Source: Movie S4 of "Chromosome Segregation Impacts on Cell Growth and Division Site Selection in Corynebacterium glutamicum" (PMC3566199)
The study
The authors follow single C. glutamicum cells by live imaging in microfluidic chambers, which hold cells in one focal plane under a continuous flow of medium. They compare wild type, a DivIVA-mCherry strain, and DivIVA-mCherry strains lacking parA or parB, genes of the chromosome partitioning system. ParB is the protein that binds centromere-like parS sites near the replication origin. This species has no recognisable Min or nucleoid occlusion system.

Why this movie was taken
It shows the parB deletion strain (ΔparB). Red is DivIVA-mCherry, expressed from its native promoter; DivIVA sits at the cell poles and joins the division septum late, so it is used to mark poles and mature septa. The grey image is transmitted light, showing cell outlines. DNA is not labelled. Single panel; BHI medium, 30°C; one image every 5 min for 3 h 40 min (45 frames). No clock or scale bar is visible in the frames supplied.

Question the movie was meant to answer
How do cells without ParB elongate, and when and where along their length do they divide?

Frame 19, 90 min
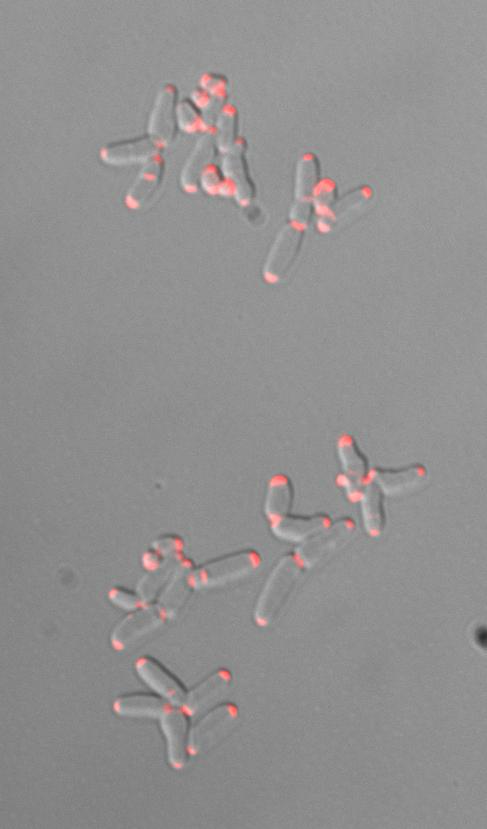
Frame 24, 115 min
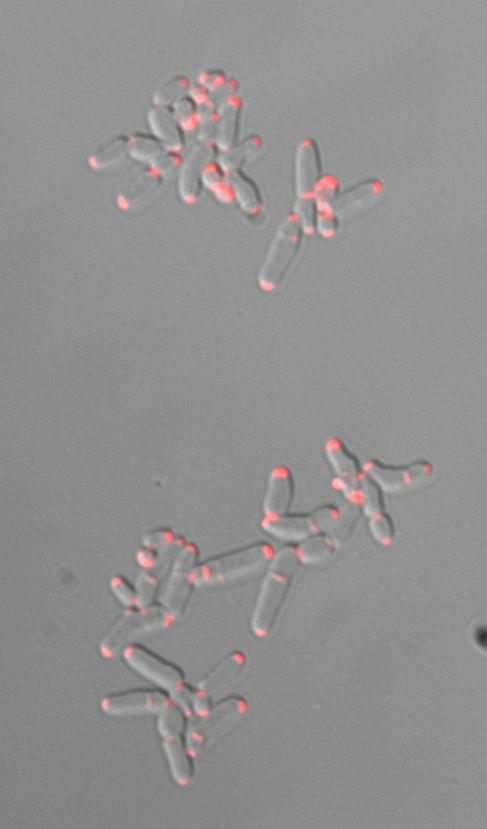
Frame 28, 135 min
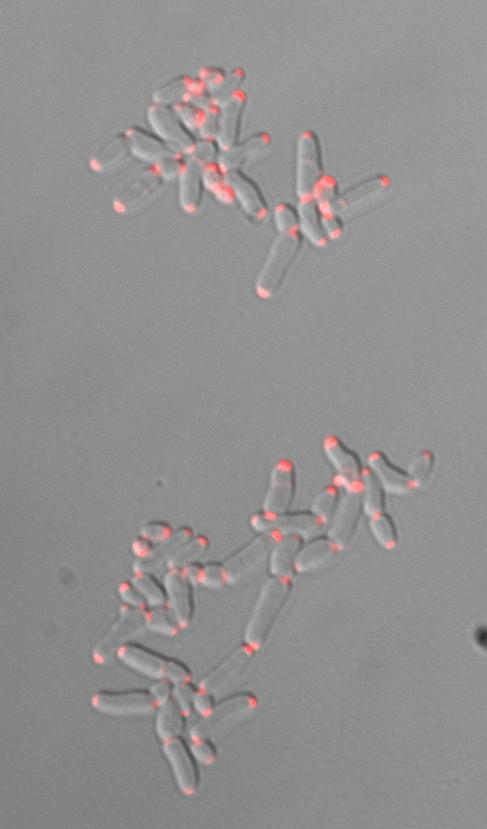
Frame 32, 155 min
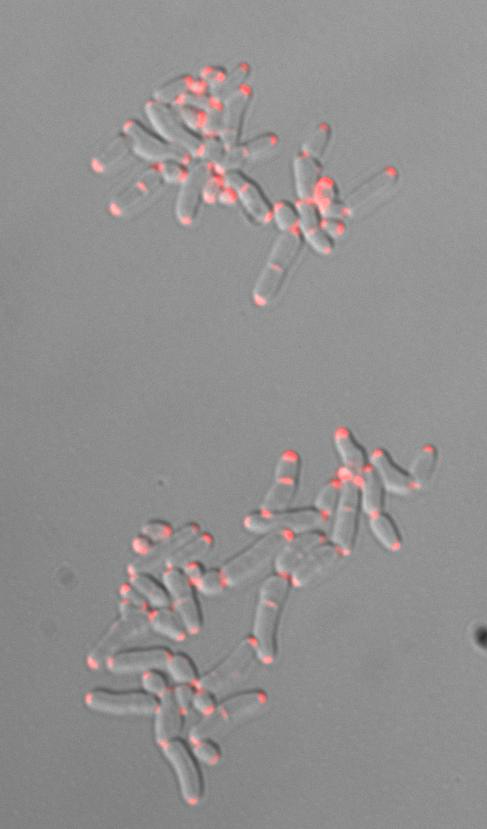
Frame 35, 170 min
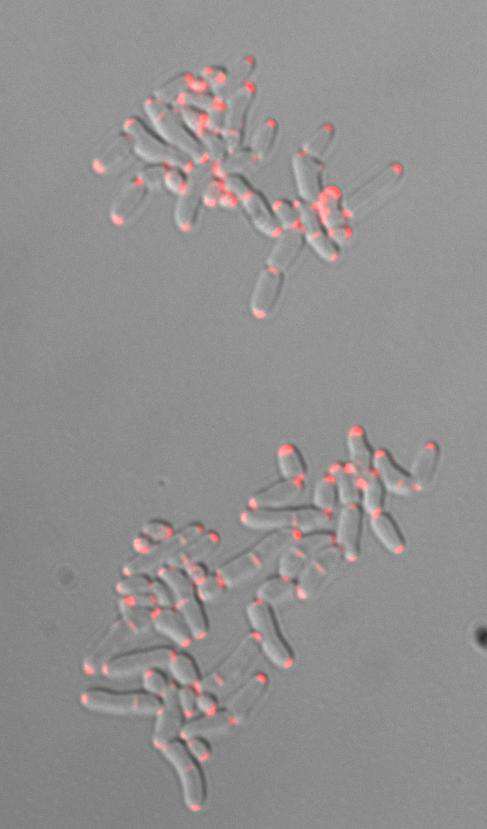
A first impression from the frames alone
Off-centre septa between about 75 and 175 min seem biased toward the joint-side pole. Frames: many displaced septa lie toward the pole that faces a previous division site. Examples are both serial septa of the neighbouring cluster's right-hand rod, the lowest cluster's upper left rod and both its right-hand rods, the long rod at 145 min, and the lowest cluster's leftmost rod at 160-165 min. Outer-side exceptions exist, including the bright-capped upper cell and several septa after 195 min, so the bias is not absolute. Inference: without ParB, the chromosome mass may often stay nearer the older pole and leave DNA-poor space at the younger end. The notes say displacement is not tied to one pole's age, but a statistical bias would still be compatible with the exceptions. The examples were picked by eye.

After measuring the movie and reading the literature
Bacteria lacking ParB divide nearer their newer end
In one movie of Corynebacterium cells lacking the chromosome-sorting protein ParB, 26 of the 35 clearly off-centre division walls lay nearer the end made at the last division, but some cell families did not show this and control cells leaned slightly the same way.

Two limits come first. DNA is not labelled here, so the proposed cause is untested. And the signed septum position in ΔparB is not significantly different from the control's (p=0.31); only its spread is (p=0.013).

The question is whether misplaced division walls in cells lacking ParB favour one end. Each rod has an older end and a newer end made at the last division, where it still touches its sister. I followed septa through enlarged crops, marked both poles and the septum, and snapped the marks to the DivIVA signal.

The bias is there. Of 48 ΔparB septa, 26 lie on the newer side, 9 on the older and 13 near the middle (p=0.006). Where the previous division was witnessed, the count is 23 to 4 of 36. Strong displacement is 15 to 1. All the reader's named examples hold. It survives 3 px jitter and pole-label flips by founder (p=0.015).

It is also uneven. The lowest and lower-left groups carry most of it. The isolated pair is balanced (5 to 4), the right-hand cluster goes the other way (3 of 4), and the groups the reader did not name are not significant (7 to 4 of 15).

It is not special to ParB. ΔparA gives 10 to 3 of 15 septa, from only four founders. The control leans weakly (6 to 0 of 17, mean 0.463; 4 to 0 of 14 with clear poles, mean 0.482).

The reader's explanation is that DNA stays toward the older end. Compartment fate is indirect evidence. Of five newer-end compartments cut at 0.19-0.28, four barely elongated in 50-90 min and one grew moderately; six older-end rods grew 29-43 px/h. All four cut at 0.30-0.36 grew 23-30 px/h. So at most the extreme divisions look as if they make DNA-free cells. Faster growth of the old pole, known in this species, could explain a slight lean in every strain but not easily the extreme cases.

The source paper reports variable septa, anucleate cells and repeated division at the same pole, and arrows one ΔparA example. Its symmetry measure takes the nearest pole, so it cannot say which end. Mycobacterial division rings have been reported slightly nearer the new pole. I found no signed measurement for par mutants of this species in a limited search.

I judge the observation real for this movie, strong in some lineages and absent in others, and the explanation partly supported. What is new is only the direction. Blind, lineage-based rescoring with nucleoid and origin labels, and many more control divisions, would settle it.

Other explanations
1. Faster old-pole growth after an early-marked site, about 0.25. For: reported old-pole growth excess in this species; DivIVA arrives late; the control leans the same way (mean 0.463). Against: it would not easily give f=0.19-0.28 or compartments that stop growing. Untested here, as there is no fixed mark on the wall to measure each pole.

2. Repeated division at the same pole within a lineage, about 0.15. For: the paper reports it; one rod gives 0.19 then 0.21; founders differ strongly. Against: founder-wise label flips still give p=0.015.

3. Sampling or scoring artefact, about 0.15. For: unblinded; resolvable rods are mostly free-ended; groups the reader did not pick give p=0.39-0.55; first-generation pole ages come from contact only. Against: the witnessed subset is stronger (0.405), inner rods show it (15 septa, 0.434, p=0.048), jitter does not remove it, and the same method gives near-central values in the control.

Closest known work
Nearest: PMC3566199 (opened, source): variable and repeatedly same-pole septa in ΔparA/ΔparB in these movies; unsigned, no pole age. Left as new: only the direction (newer pole) in this movie's ΔparB and S3's ΔparA septa.

PMC3989709 (opened in passages, review): mycobacterial Z-rings reported slightly nearer the NEW pole (citing Santi 2013, Singh 2013); C. glutamicum old pole grows slightly more; origin proposed tethered at the old pole after division. Same direction, other organism; no signed par-mutant data in the passages read.

PMC8594916 (opened in passages): C. glutamicum old pole shows more new wall; software records septum position relative to the new pole; no par mutants in the passages read.

PMC5461407 (opened in passages): wild-type origins at both poles, no old/new bias in replication timing.

PMC3438161 (opened in passages): M. smegmatis septum at mid-cell, asymmetry from later polar growth.

PMC10714820 (opened in passages): M. smegmatis ΔparA raises the old-pole/new-pole DivIVA ratio.

PMC6007833 and PMC7083940: seen in search only. Donovan 2010 and Ginda 2013 were not reached.

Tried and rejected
A window of 75-175 min only: not supported, since frames 37-45 give 6 new against 1 old; but all frames outside 15-36 together are not significant (14 septa, p=0.51).

A ParB-specific effect: rejected. ΔparB against ΔparA p=0.63; against control p=0.31 (ΔparA against control p=0.23). Only the spread differs (p=0.013).

Dependence on cell length: none (Spearman 0.08, p=0.58).

S5 for DNA against pole age: not possible.

Not done: pole-by-pole growth; blind second scoring; crowded interiors; earliest septa with unknown poles; growth of every joint-side daughter (9 measured).

